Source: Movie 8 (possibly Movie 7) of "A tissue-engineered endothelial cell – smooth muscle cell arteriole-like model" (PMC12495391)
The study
The authors build a perfusable tube about 150 µm in diameter in a collagen I gel, lined with human brain vascular smooth muscle cells and then, on the luminal side, GFP-expressing human umbilical vein endothelial cells (HUVECs). They test its structure, barrier function and responses to flow, inflammation and injury.

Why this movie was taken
It is one of a series in which vessels in uncrosslinked or genipin-crosslinked (stiffer) collagen receive sinusoidal flow at 1 Hz, mean wall shear stress 20 dyne/cm². From the file order this is a crosslinked gel, with peak-to-peak amplitude 20 dyne/cm² (15 if Movie 7). Single-panel phase contrast at the vessel mid-plane, 10× objective, no fluorescent marker; the vessel runs horizontally with collagen above and below. 10 frames per second, for 10 s; printed clock 00:00 to 00:10. Blue and green grid lines are an overlay; the small label on the scale line is not readable, but one grid square is probably about 100 µm.

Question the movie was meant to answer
Does the vessel's diameter change over time under this flow, and if so, by how much and in what pattern?

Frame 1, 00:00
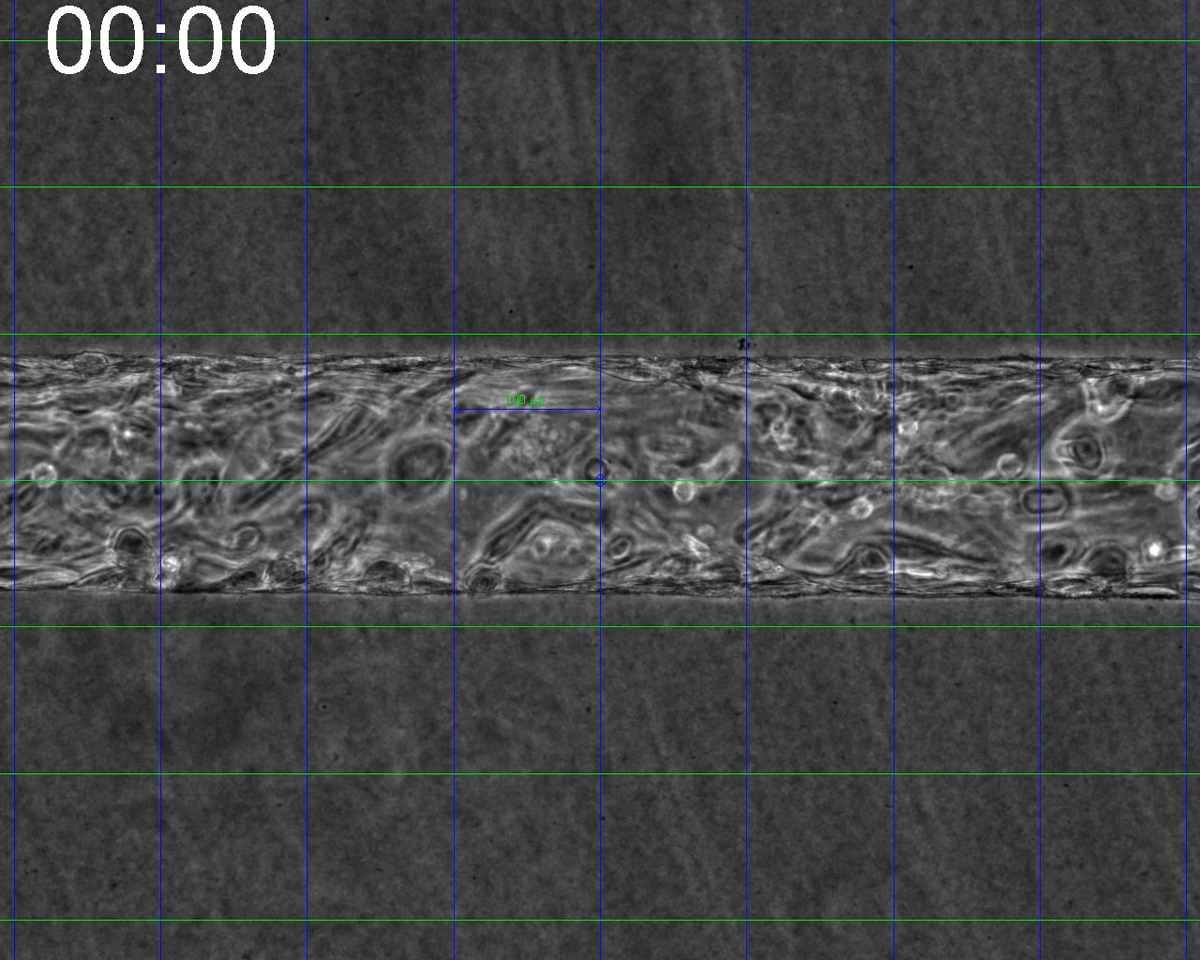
This engineered arteriole is a two-layer living tube: brain vascular smooth muscle cells line a channel in collagen, and endothelial cells cover them on the luminal side. In a real arteriole, endothelium senses shear and, through signals such as nitric oxide, adjusts smooth muscle tone over seconds to minutes, while each pressure pulse stretches the wall passively within a fraction of a second. Here sinusoidal flow at 1 Hz tests mainly that passive part: pressure rising with flow should push the wall outward, and the collagen, which bears much of the load, should recoil. Genipin crosslinking should stiffen the gel and shrink this excursion.

At the start the tube is open and evenly wide, roughly 160 µm if a grid square is 100 µm. Thin, elongated cells stacked along both edges form a continuous wall, and flattened cells cover the surface between them. Some long cells run obliquely to the axis, probably smooth muscle, though phase contrast cannot reliably separate the two types. A few rounded, bright cells are probably loosely attached or dying. The surrounding gel contains no obvious invading cells, and the wall shows no gap or detachment. One frame cannot reveal where in the pressure cycle the vessel is.

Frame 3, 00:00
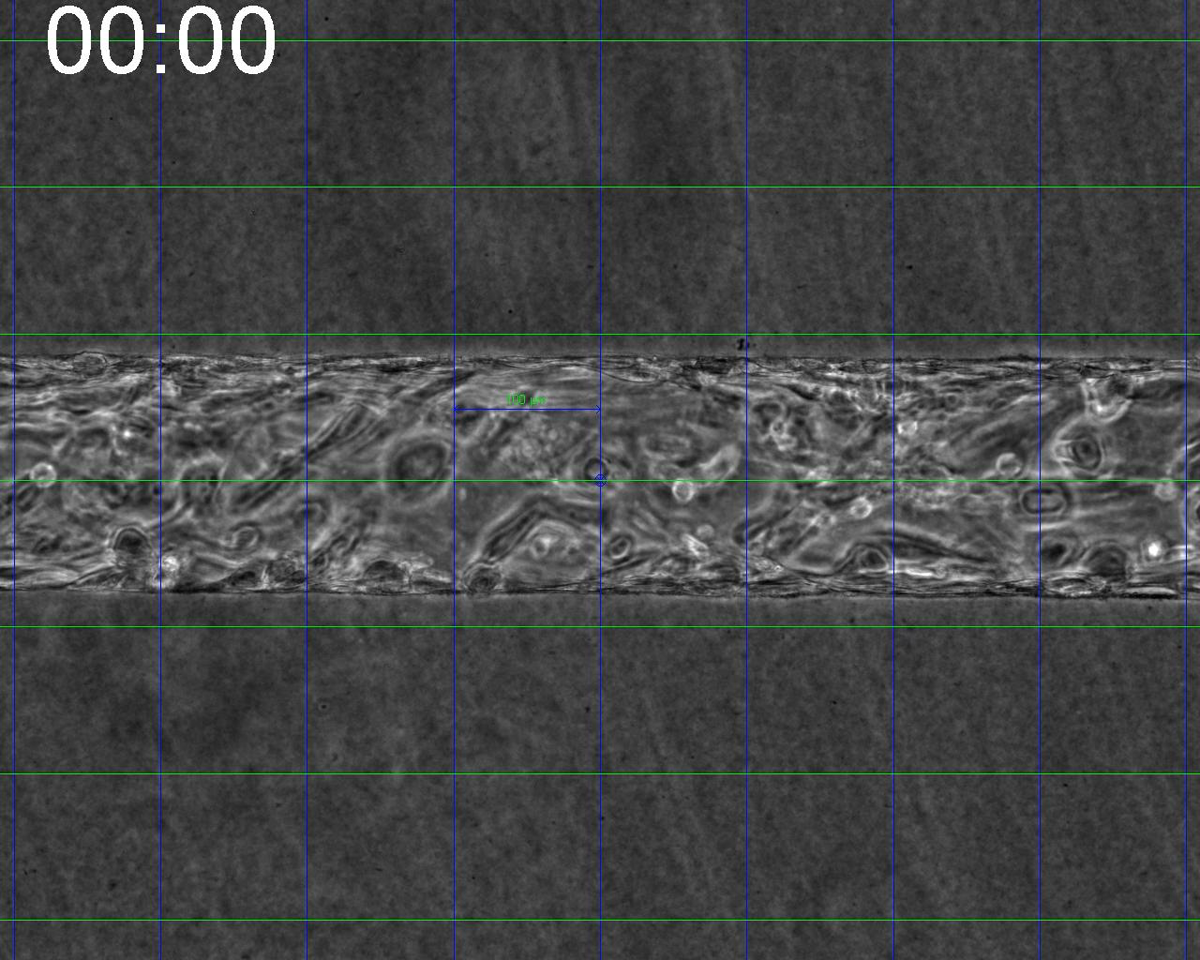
The vessel narrows very slightly over this interval of about 0.2 s, a fifth of a flow cycle. Both cell-lined edges move inward by a small fraction of a micrometre, together about 0.3 µm or 0.2% of the diameter. Opposite movement of the two walls cannot come from a shift of the whole dish, so this is probably elastic recoil of collagen and cells as the pressure in the lumen falls. The excursion is far too small to notice without careful measurement, as expected for a stiff, crosslinked gel.

The vessel also shifts along its axis by about 0.5 µm, and the gel beside it moves the same way by nearly as much, so this is not shear dragging the lining alone. The cells keep their shapes and neighbours, and the rounded cells stay with the lining while medium should be flowing past, which suggests they are attached, if only weakly. Smooth muscle contraction would be too slow to explain a change within 0.2 s, but one fifth of a cycle cannot yet show whether the narrowing is rhythmic.

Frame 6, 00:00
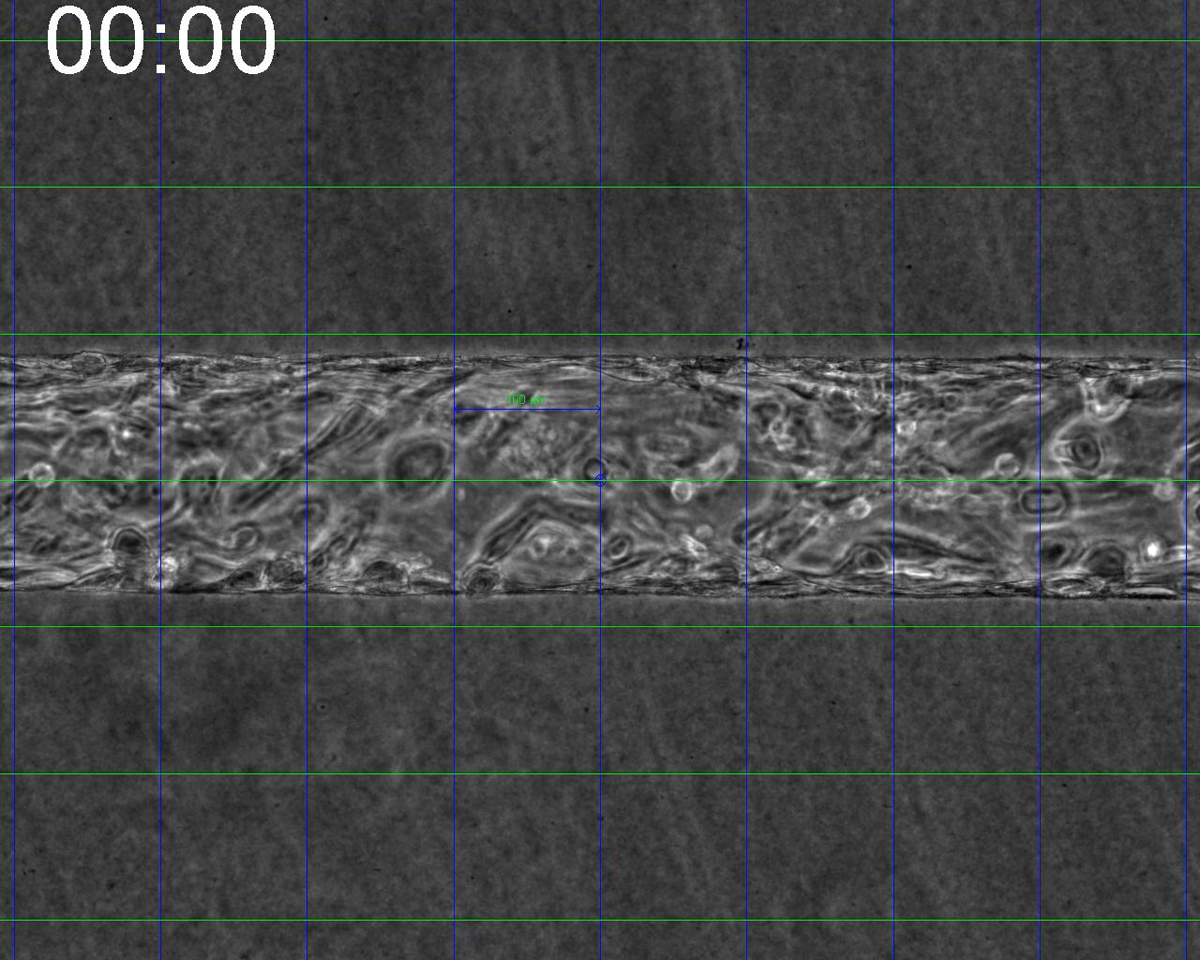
The vessel passes its narrowest point and begins to widen. The narrowing seen earlier bottoms out about 0.3 s into the recording, then both cell-lined edges move outward, so the vessel is about 0.6 µm wider by the end of this 0.3 s interval. The turn from recoil to distension within a fraction of a second is what a passive wall should do as sinusoidal pressure starts to rise again. It is much faster than smooth muscle tone could change. The small size of the movement probably means that crosslinked collagen bears most of the pulsatile load, although a small pressure swing at this point along the vessel would look the same.

The vessel continues to shift along its axis, by another 0.7 µm or so, and the surrounding gel goes with it. The whole construct, or the stage holding it, is therefore moving more than the lining is sliding over its matrix. The lining cells keep their shapes and neighbours and the rounded cells stay attached.

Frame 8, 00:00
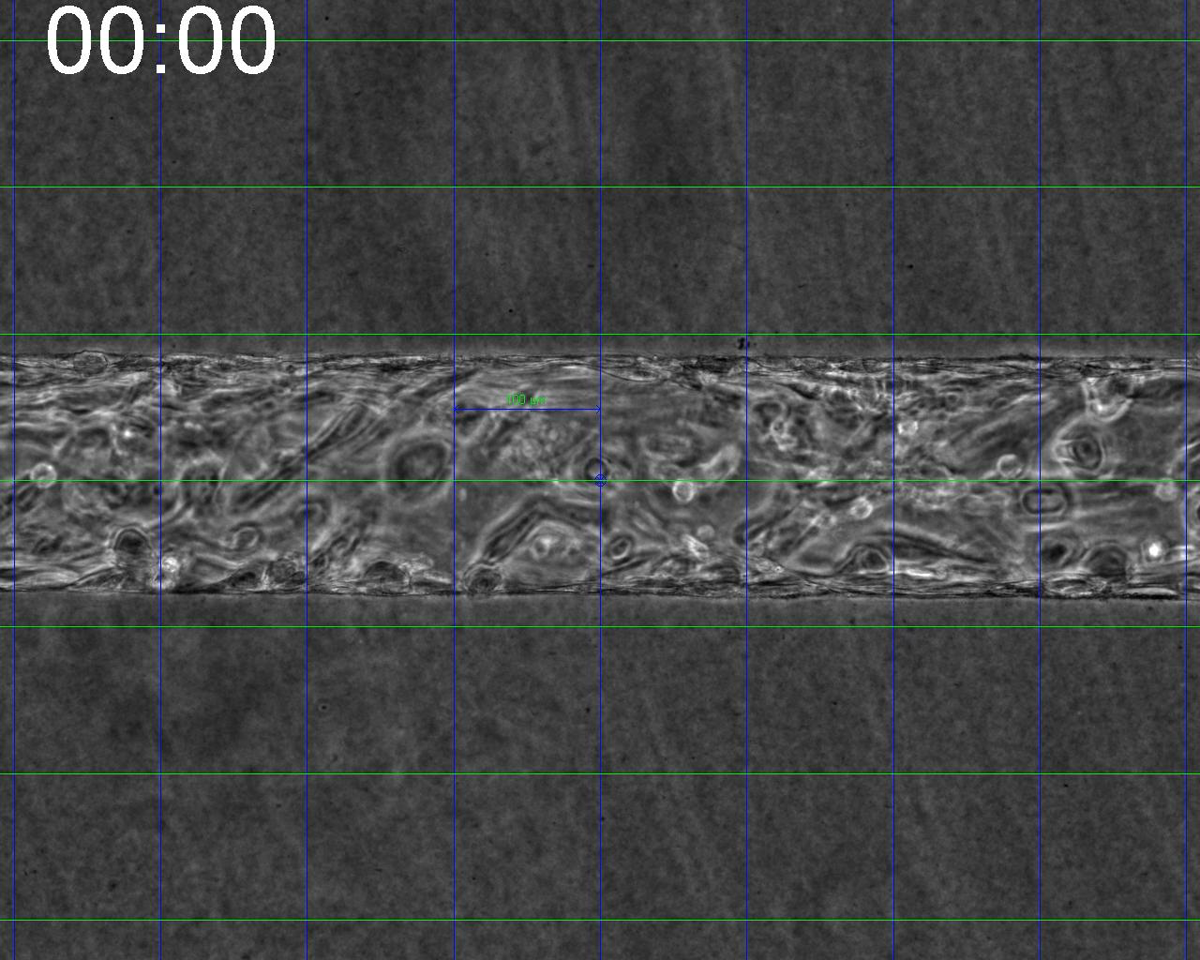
The vessel reaches its widest point, gaining another 0.6 µm or so in about 0.2 s. From narrowest to widest the diameter has grown by about 1.2 µm, roughly 0.75%, in about 0.4 s. Both walls move outward by similar amounts, so pressure in the lumen is probably stretching the whole circumference elastically, with the gel yielding a little on each side. Half a cycle at 1 Hz lasts 0.5 s, so the timing fits the imposed flow. Whether the stretch is small because the gel is stiff or because the local pressure swing is small cannot be settled from this vessel alone.

The movement along the axis has now reversed, by about 1 µm, with specks in the gel moving the same way nearly as far. Width and axial position do not turn at the same moment: the axial reversal comes well after the vessel began to widen, so two different responses to the flow, or a lag between pressure and bulk movement, are possible. The lining stays continuous.

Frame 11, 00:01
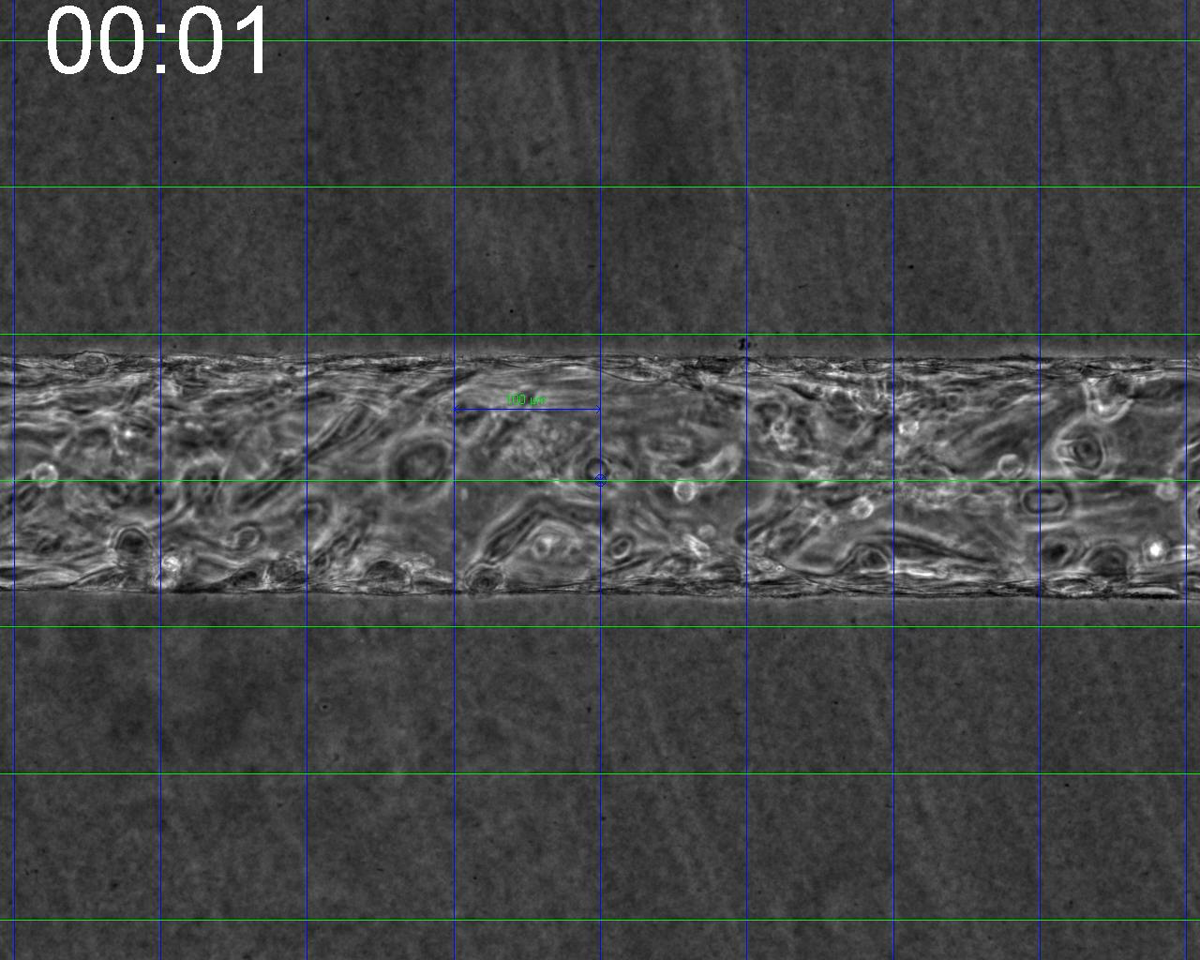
The vessel recoils by about 0.8 µm and returns to almost exactly the diameter it had at the start, completing its first pulse in one second. The full swing is about 1.2 µm, or 0.75% of the diameter. A pulse that follows the 1 Hz drive and leaves no net change is the mark of a passive, elastic wall: collagen and cells store the load as pressure rises and give it back as pressure falls. Neither yielding of the gel nor a change in smooth muscle tone is needed to explain it.

The vessel and gel together continue along the axis for about 0.6 µm, so the axial position peaks roughly 0.2 s after the vessel was widest. Over the cycle this movement, about 1.6 µm, is slightly larger than the change in diameter. Because gel well away from the wall takes part, bulk movement of the construct is more likely than slippage of the cells. The rounded cells travel with the lining, and no cell detaches.

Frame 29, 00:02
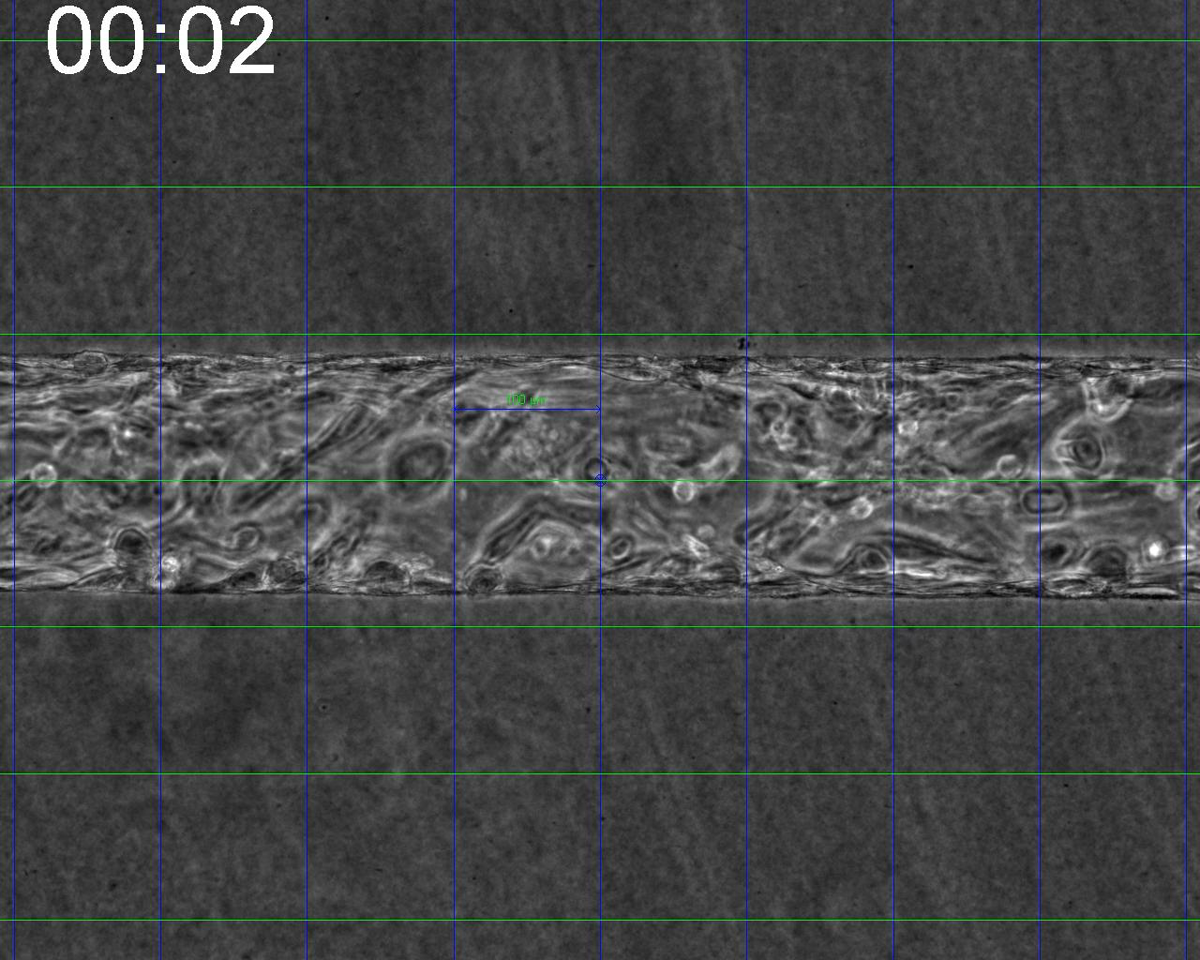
The vessel pulses through its second cycle and most of its third, ending just past its widest point. Each swing is again about 1.2–1.3 µm, and the widest moments come one second apart, so the wall is following the imposed flow. Distension takes about 0.4 s and recoil about 0.6 s. That asymmetry may come from the pump waveform, or from slower drainage and viscous recoil of the gel; only a pressure record would tell. The diameter about which the vessel pulses has neither grown nor shrunk, so the wall is not creeping under the repeated load, although this is too short a time to rule out a slower change in smooth muscle tone.

The lining and rounded cells sway back and forth along the axis by about 1.4 µm per cycle. Specks in the gel sway with them, in step and nearly as far, so most of this is movement of the whole construct, not cells tilting on their attachments. The lining remains continuous.

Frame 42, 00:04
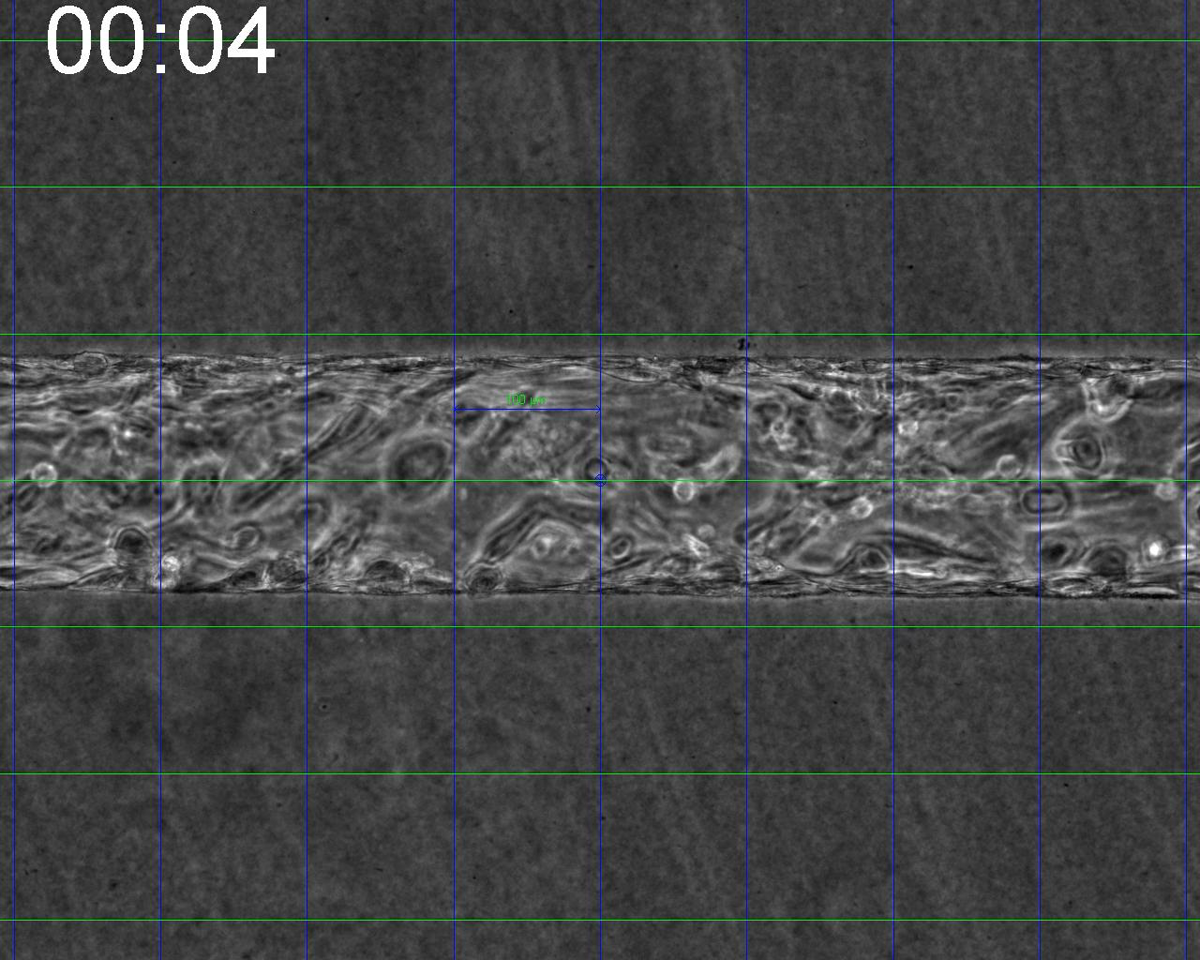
The vessel reaches about the fourth flow cycle with its pulse unchanged. Since the last view it has recoiled, widened again and begun another recoil, with the same swing of about 1.2 µm about the same mean diameter. Repeated loading has therefore produced neither softening nor stiffening that can be measured, which argues against gradual yielding of the collagen over a few cycles. Slower creep or a slow change in smooth muscle tone would not necessarily show yet.

The lining, rounded cells and gel continue to sway together along the axis, and the spread cells keep their outlines and contacts. One rounded cell is beginning to part company with its neighbours: it sits about 0.4 µm from where it started relative to the lining around it, while other rounded cells return to place. It may be slipping or rolling on weak adhesions under shear, but the displacement is still small. The rest stay anchored.

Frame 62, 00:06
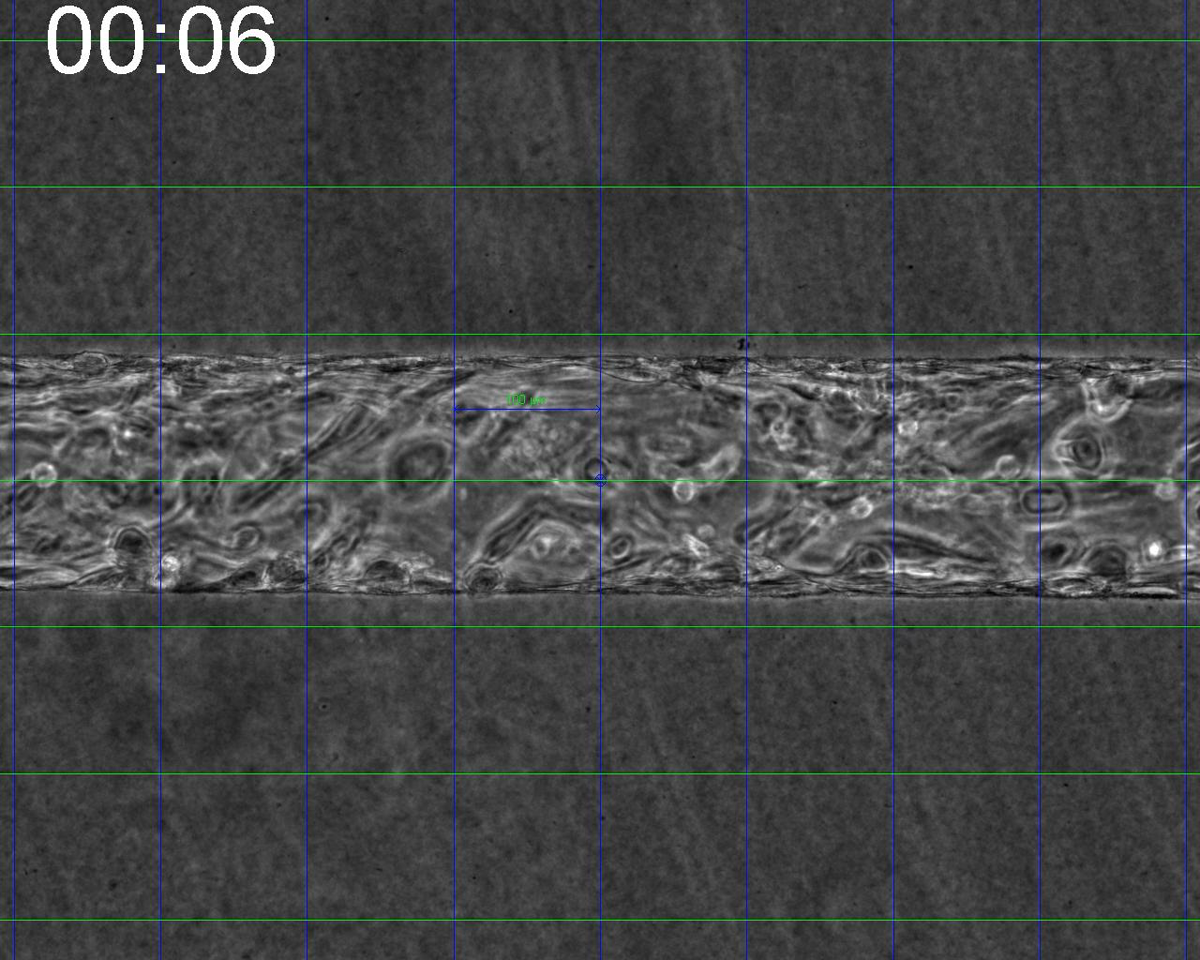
The vessel has pulsed through about six flow cycles without losing or gaining calibre. Two more full swings of about 1.2–1.3 µm pass in this interval, and it ends close to its narrowest. The pulse is as large as at the start, so the wall is not visibly softening or stiffening under repeated loading.

If the stated 20 dyne/cm² swing is reached, laminar flow in a tube this wide implies a pressure-gradient swing of very roughly 50 Pa per millimetre. The pressure on this wall segment then depends on how much vessel and tubing lie downstream. So stiff crosslinked collagen remains the likely reason for so small a pulse, but a low local pressure is not excluded.

The lining cells keep their outlines and contacts. The one rounded cell that had begun to shift is now about 0.8 µm from its starting place relative to the lining, moving steadily one way between the back-and-forth sways. Its attachment is probably giving way slowly, since neighbouring rounded cells return to their places.

